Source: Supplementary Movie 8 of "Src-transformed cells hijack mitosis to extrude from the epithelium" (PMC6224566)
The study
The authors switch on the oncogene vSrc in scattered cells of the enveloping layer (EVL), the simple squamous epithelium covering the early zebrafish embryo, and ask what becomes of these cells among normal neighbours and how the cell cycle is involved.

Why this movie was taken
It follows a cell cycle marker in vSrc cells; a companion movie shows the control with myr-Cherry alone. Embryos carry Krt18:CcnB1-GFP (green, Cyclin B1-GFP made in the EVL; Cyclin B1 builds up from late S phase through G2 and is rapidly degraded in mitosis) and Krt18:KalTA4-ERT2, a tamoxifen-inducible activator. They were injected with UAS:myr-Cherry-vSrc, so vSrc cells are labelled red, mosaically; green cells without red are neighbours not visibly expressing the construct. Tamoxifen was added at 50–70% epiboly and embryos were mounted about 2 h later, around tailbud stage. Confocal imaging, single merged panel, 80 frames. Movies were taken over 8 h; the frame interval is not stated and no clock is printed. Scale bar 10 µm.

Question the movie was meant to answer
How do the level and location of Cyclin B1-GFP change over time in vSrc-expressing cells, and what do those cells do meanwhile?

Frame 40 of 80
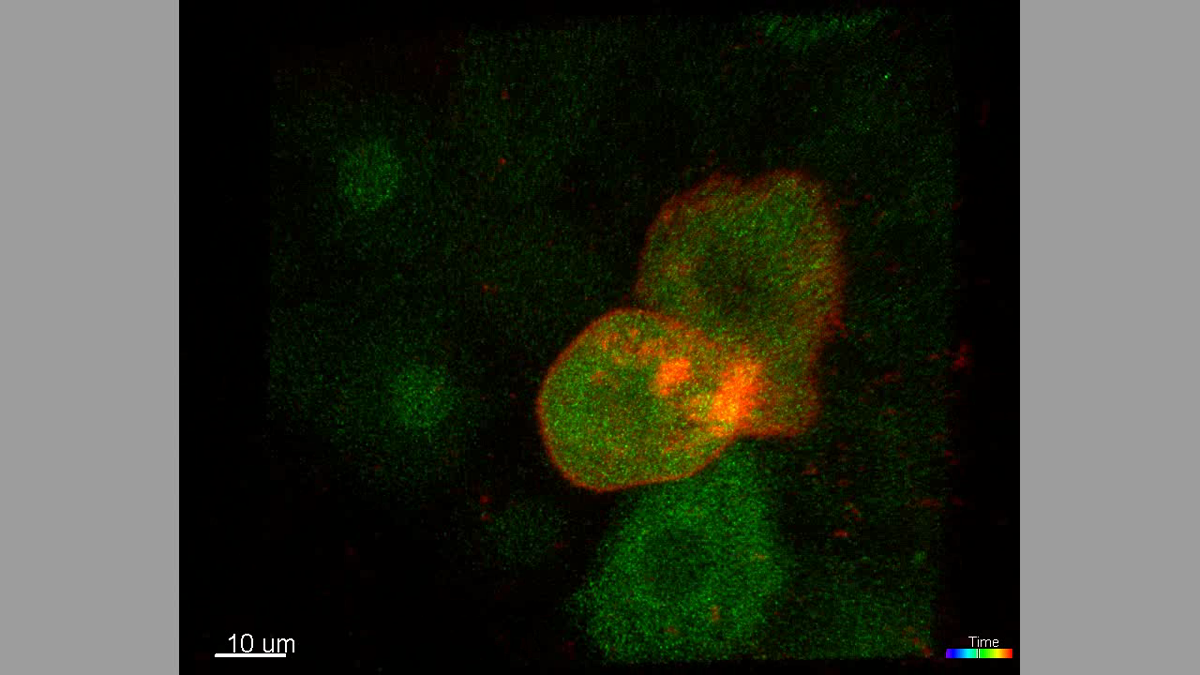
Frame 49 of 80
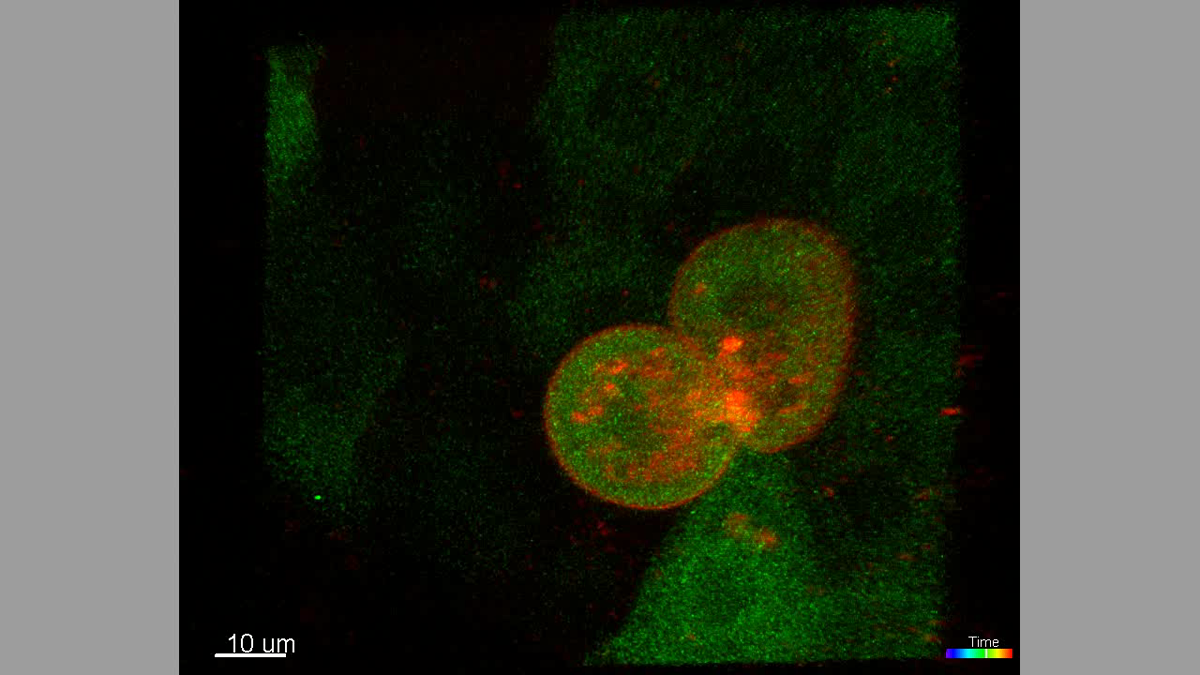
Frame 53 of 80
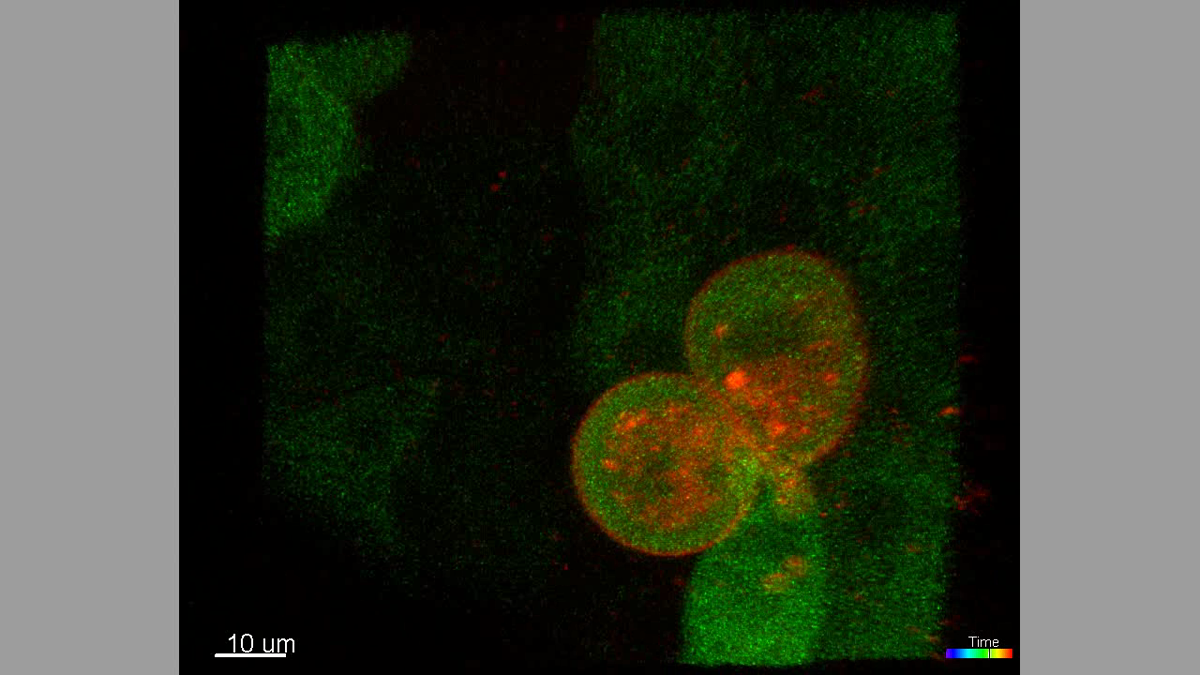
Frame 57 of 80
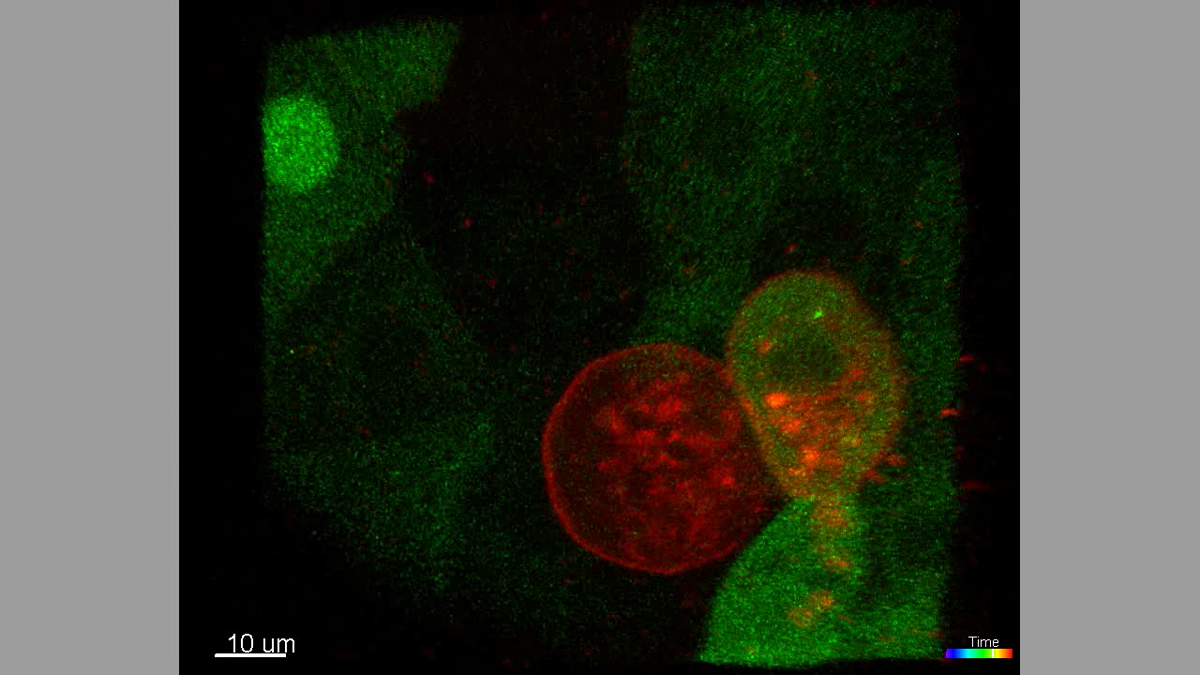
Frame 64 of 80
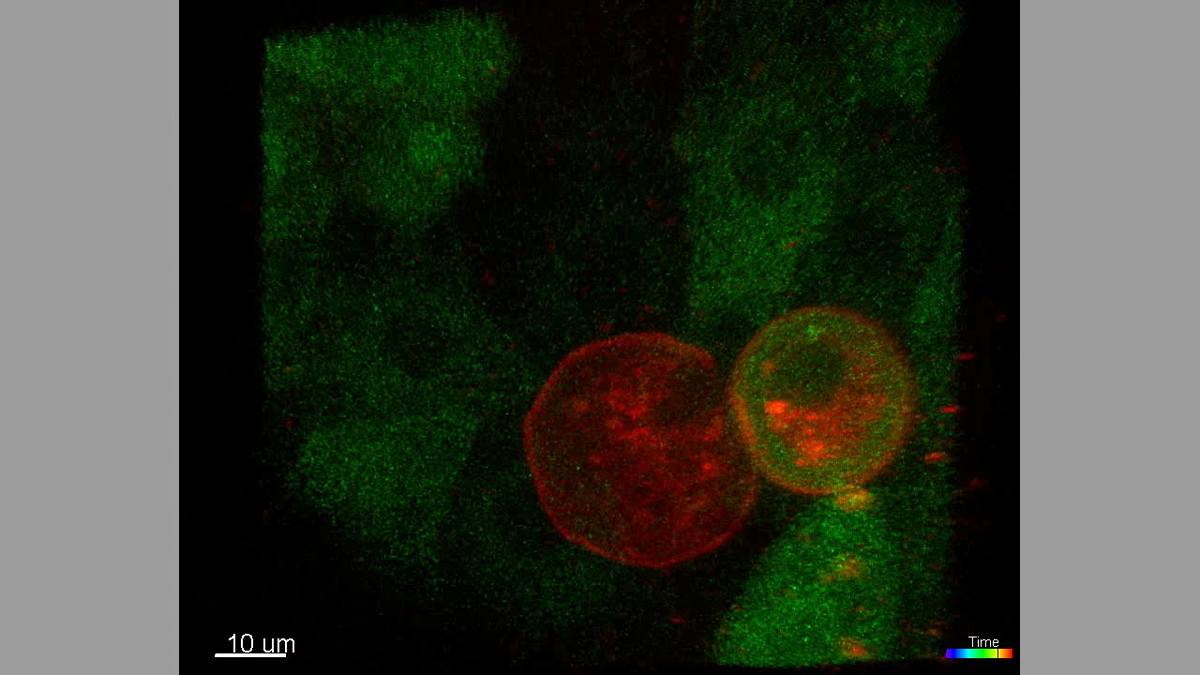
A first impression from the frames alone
Cyclin B1-GFP disappears in one frame interval as the cell widens. Seen: diffuse Cyclin B1-GFP at frame 54 is gone at frame 55, with no nuclear accumulation, spindle or furrow. The myr-Cherry rim stays continuous and the cell widens from about 33 to 41 µm. Known: APC/C destruction would follow mitotic entry and is not expected to enlarge the cell. Inference: the membrane may become permeable to soluble protein. Alternatively, loss of cortical tension may let a sphere flatten, making the widening spread rather than volume gain, or a very brief abortive mitosis may fall between frames. Cyclin loss would then be a late result of extrusion or death rather than a cell cycle step.

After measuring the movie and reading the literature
Expelled cancer-like cells suddenly leak and swell
In one movie, both of two zebrafish skin cells being pushed out by a cancer gene abruptly lost a cell-cycle protein and swelled, which looks more like a dying cell's membrane giving way than a step of cell division, although leakage itself was not tested.

Leakage itself could not be tested: no inert soluble protein, impermeant dye, APC/C block or z-stack is available. What follows separates what is seen from that inference.

Seen: in 2 of 2 vSrc cells in this one movie, Cyclin B1-GFP drops abruptly as the cell widens. In the lower-left cell, green falls from 65 to 15 grey levels between frames 54 and 55 and reaches background by 57, while myr-Cherry is largely retained; diameter goes from about 27 to 31 µm, then 34 µm by frame 60. Neighbours do not dim. The reader's diameters are too large, and swelling outlasts GFP loss.

The reader missed the second cell, which repeats this at frames 72-74. Frame 73 catches it halfway: one cytoplasmic spot has fallen from 42 to 19 while the nucleus still holds most of its signal (49 to 41); a frame later the nucleus is empty. Escape through a failed outer membrane, delayed by the nuclear envelope, would look like this. It is one frame of one cell; the first cell shows no such lag.

Two neighbours provide internal controls for mitosis: nuclear import or a spindle-like patch, slow decline over many frames, then daughters. The myr-Cherry control divides similarly. Neither vSrc cell shows a patch or furrow.

Evidence the other way: both cells lose some green gradually beforehand, and the second cell's nucleus:cytoplasm ratio climbs from 0.7 to 1.1. Because the whole field dims at 68-69, its nuclear signal probably rose in truth. That could be early mitotic import, or the partly permeable nuclear envelope the paper reports. Red contents freeze in only 1 of 2 cells. No escaped GFP was seen outside.

I favour membrane permeabilisation, a lytic end, at about 80%, with a hidden abortive mitosis at about 10%. Trigger, phototoxicity, and volume gain versus flattening remain open.

No other opened movie tests this; Movie 1 shows two extruded vSrc cells collapsing abruptly, by eye. The paper prints before and after states in Fig. 4b and says apical parts die, 'presumably via anoikis', but the passages read do not describe the sudden loss. Its measurements precede extrusion, so its conclusions stand. Swelling with release of cytosolic proteins is known in lytic death (PMC10987646). This is a new case of a known kind, useful as a caution: in these two cells, disappearance of the reporter after extrusion should not be read as cell-cycle progression.

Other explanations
1. APC/C destruction in a brief abortive mitosis: about 10%. For: B's nucleus:cytoplasm ratio rises 0.7 to 1.1 and, allowing for the global dimming at 68-69, nuclear signal probably really rose; slow green decline beforehand. Against: no bright import peak, patch, furrow or daughters in either cell; both normal mitoses take many frames; widening, frozen contents and cytoplasm-first loss are not expected. The paper's partly permeable nuclear envelope without full breakdown also explains the ratio.
2. Degradation in a dying cell with an intact membrane: about 5%. Not excluded by a test; speed, widening and cytoplasm-first loss argue against.
3. GFP quenching at death (acid, denaturation): about 3% as sole cause; untested.
4. Imaging artefact: under 2%; neighbours and red steady, second cell repeats it about 19 frames later.
5. Phototoxicity as trigger: compatible with permeabilisation and untested; neighbours in the field survive and divide.
6. For the widening only: spreading of a sphere after loss of cortical tension instead of volume gain. Open; a projection cannot decide.

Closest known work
Nearest, PMC6224566 (source; opened): states that apical vSrc parts die after extrusion and prints the end states in Fig. 4b. Left as new: the abrupt soluble-protein loss with widening (2 of 2 cells) and cytoplasm-before-nucleus order (1 of 2).
PMC10987646 (NINJ1 in ferroptosis; opened): swelling, loss of membrane integrity and release of cytosolic proteins, the same kind of event. Differs: cultured macrophages and fibroblasts, chemical trigger, swelling precedes permeability loss.
PMC7190276 (secondary necrosis after caspase-1; abstract only): delayed lysis; other trigger and cells.
PMC11445581 (APC/C and Cyclin B1; abstract only): the rival process.
PMC4240608 (Cyclin B1 overexpression kills HeLa without mitotic arrest; abstract only): a lead, not a test.

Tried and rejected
Bleaching, gain or focus change at 54-55: rejected, neighbours and cell B steady. Dilution by swelling: rejected, loss is to background. Slow normal mitotic degradation: the same views find it in two neighbours. Automatic nucleus picking in cell B jumped position from frame 74, so those ratios were discarded for fixed spots. Local background box for A is contaminated by neighbours from frame 56, so later (negative) integrated-green values are not used. Integrated red in A rises about 25% at 54-55 as the projection grows, so red is used only qualitatively. Texture freezing uninformative for B. Movie 9 dying basal cell fragments with red retained: not the same event. Movie 5 keeps H2B-GFP, but H2B is chromatin-bound, so not a test. My earlier statement that B's nuclear signal barely rose ignored the global dimming and is withdrawn.

